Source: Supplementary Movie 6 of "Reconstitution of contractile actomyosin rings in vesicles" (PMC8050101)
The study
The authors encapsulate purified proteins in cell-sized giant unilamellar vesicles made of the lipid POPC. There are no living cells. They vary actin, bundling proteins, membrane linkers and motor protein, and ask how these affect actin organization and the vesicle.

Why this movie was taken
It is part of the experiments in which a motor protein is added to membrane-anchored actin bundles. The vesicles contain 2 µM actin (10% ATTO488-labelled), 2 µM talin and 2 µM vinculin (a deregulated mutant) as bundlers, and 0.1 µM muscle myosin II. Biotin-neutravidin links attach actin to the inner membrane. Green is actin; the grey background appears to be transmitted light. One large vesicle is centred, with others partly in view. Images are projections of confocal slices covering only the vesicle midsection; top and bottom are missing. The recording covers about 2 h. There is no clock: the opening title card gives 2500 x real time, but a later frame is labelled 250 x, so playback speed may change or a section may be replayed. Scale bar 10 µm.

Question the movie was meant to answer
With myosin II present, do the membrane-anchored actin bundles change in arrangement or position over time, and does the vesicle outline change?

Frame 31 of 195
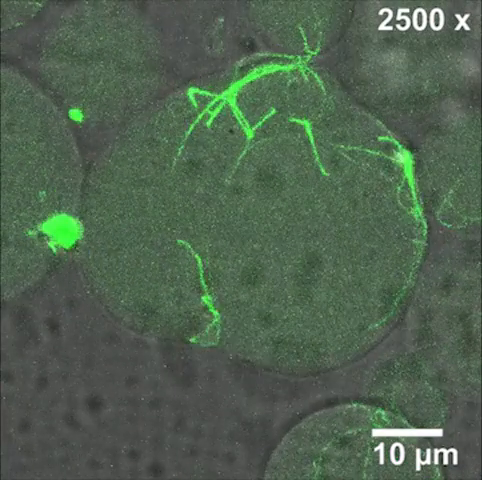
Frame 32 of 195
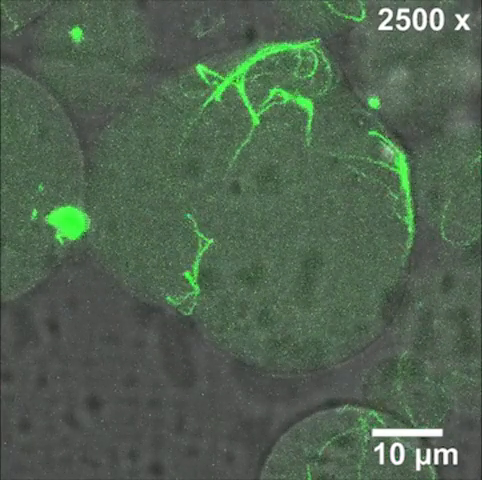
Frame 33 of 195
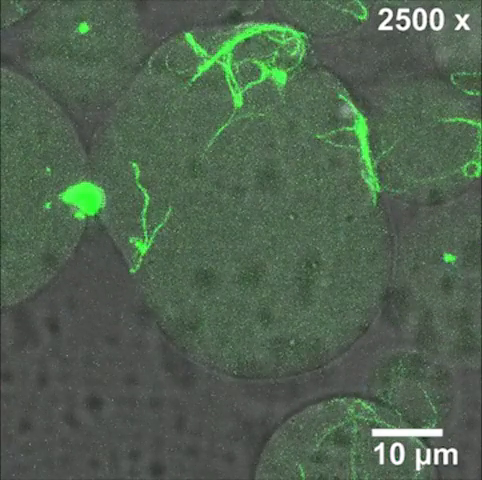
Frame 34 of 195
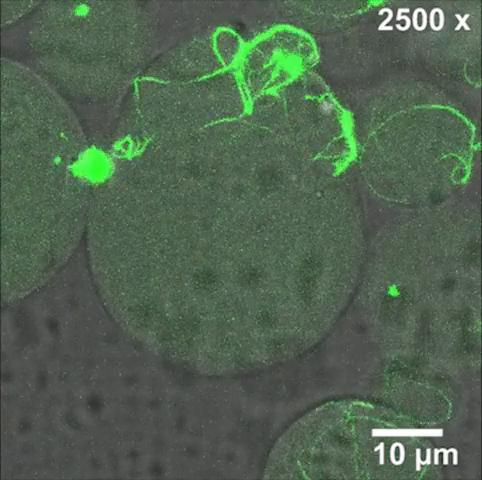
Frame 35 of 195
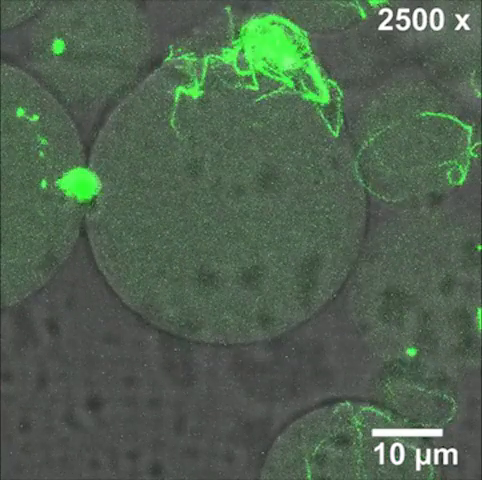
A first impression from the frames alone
The furrow travels with its actin attachment instead of deepening. Seen: membrane under the bundle foot becomes shallowly concave (frame 32), the concavity moves up with the foot (frames 33-34), membrane left behind bulges outward, and the outline becomes smooth once actin has gone (frame 35). Actin on the two flanks moves toward the same end, in opposite rotational senses, so in-plane rolling does not explain it. Established: lipid anchors in a fluid bilayer resist tangential load weakly. Inference: the furrow is a moving local load, limited by anchor slip and spare area.

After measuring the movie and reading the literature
A vesicle's dent shifts with sliding actin
In one cell-sized lipid bubble, contracting actin-myosin strands slid to one end while a shallow dent on one side moved the same way and the vacated membrane bulged back out, much as the source paper itself describes.

What speaks against the claim comes first. The first reader said the furrow sits at the actin foot on both flanks, travels with it, and does not deepen. On the right flank this fails: the bundle does retreat upward, but the membrane beneath it is convex, and the indentation is above it, next to neighbours. On the left, a direct test of co-location was weak. The deepest point of the dent is about 4 µm from the actin in frame 31, 3 µm in frame 32 and 1 µm in frame 33, and 30-41% of outline points in the first two frames are at least as close. Nor does the dent stay equally shallow: it goes from about 0.8 to 1.2 µm, though a touching neighbour contaminates frame 33.

What remains is narrower. In one of two flanks of one vesicle, in three of the five stated frames, the outline is concave by 0.74 µm or more at every threshold (9 of 9). None of 18 actin-free measurements is below -0.30 µm once arc ends are excluded; with them, one was. Frame 30 already showed a weaker concavity away from the foot. Over frames 31-33 the dent's deepest point moves up the flank, as does the foot. The vacated site then moves outward by about 6 µm over two intervals, while the vesicle's bottom shifts 0.7-1.5 µm. Whole-outline shifts of 2-4 µm occur just before and after. Dust is an unlikely cause.

The best explanation is contraction, a shallow dent, then sliding to one pole. The movement is seen; that the foot is the load, that anchors slip, and that spare area limits depth are untested, because neither anchor nor membrane is labelled here and no myosin-free time-lapse exists among the movies. Part of the membrane is likely carried along, since Supplementary Fig. 14 shows it crumpled into clusters.

The source paper already gives this account: furrow-like indentation, sliding along the membrane, collapse, and slip because the membrane is fluid. Fig. 5a marks the indentations and dashed arrows of travel. PMC11607352 summarises it as transient deformation followed by slipping. Repetition could not be tested: neither opened movie has the myosin experiment, and the slow section is a replay.

New here are only a dent measurement and a recovery distance from one vesicle. The finding is real in part, but already in print.

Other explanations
1) Neighbour contact shapes the outline: about 0.2 as main cause on the left, about 0.4 for the right indentation. For: neighbours touch left, upper right and right; frame 33's dent lies between a contact and the foot; dent not tightly at the actin. Against: the frame-32 dent faces open background.
2) Whole-vesicle rotation or drift: about 0.05 as the whole explanation. Against: actin on both flanks goes to the top; frames 32-34 site moves 6 µm with the bottom at 0.7-1.5 µm. For: outline shifts of 2-4 µm occur at 30-31 and 34-35.
3) Changed optical section as the vesicle grows taller, as the paper proposes: affects frame 35 on; cannot be excluded as a small contribution earlier, since top and bottom were not imaged.
4) Membrane carried with the bundle (co-transport) rather than anchors slipping through it: Supplementary Fig. 14a,b shows membrane concentrated at clusters. Not separable from slip here; a mixture is likely.
5) Anchor detachment and reattachment: not testable.

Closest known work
Nearest: PMC8050101 (opened, the source): same vesicle, furrow, slide to a cluster, and the same explanation (fluid membrane, limited area). Left over: only a frame-by-frame dent measurement and the recovery number, for one vesicle.
PMC11607352 (opened): summarises the source as 'transient deformation' after which 'bundles slipped on the membrane and formed condensate clusters'; its own furrows are sustained with MinDE.
PMC11236970 (opened in passages): linear actin cortex as a slip boundary, asters without deformation; different anchors and network.
Stachowiak et al. on sliding rings in yeast protoplasts: not opened, not found; known only through the source's text.

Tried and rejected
Pixel-scale curvature: too noisy, replaced by chord sagitta. Frames 22-27 unusable (neighbour cusp in the arc). Right-flank lumen outline impossible, neighbours' lumens merge. Frame-34 dent not measurable. Dust as cause: tested, unlikely. Replay frames not counted. Earlier wording of mine that the dent sits at the foot, that recovery takes one time point, and that the dent is about twice the noise has been withdrawn or replaced by the counts above.

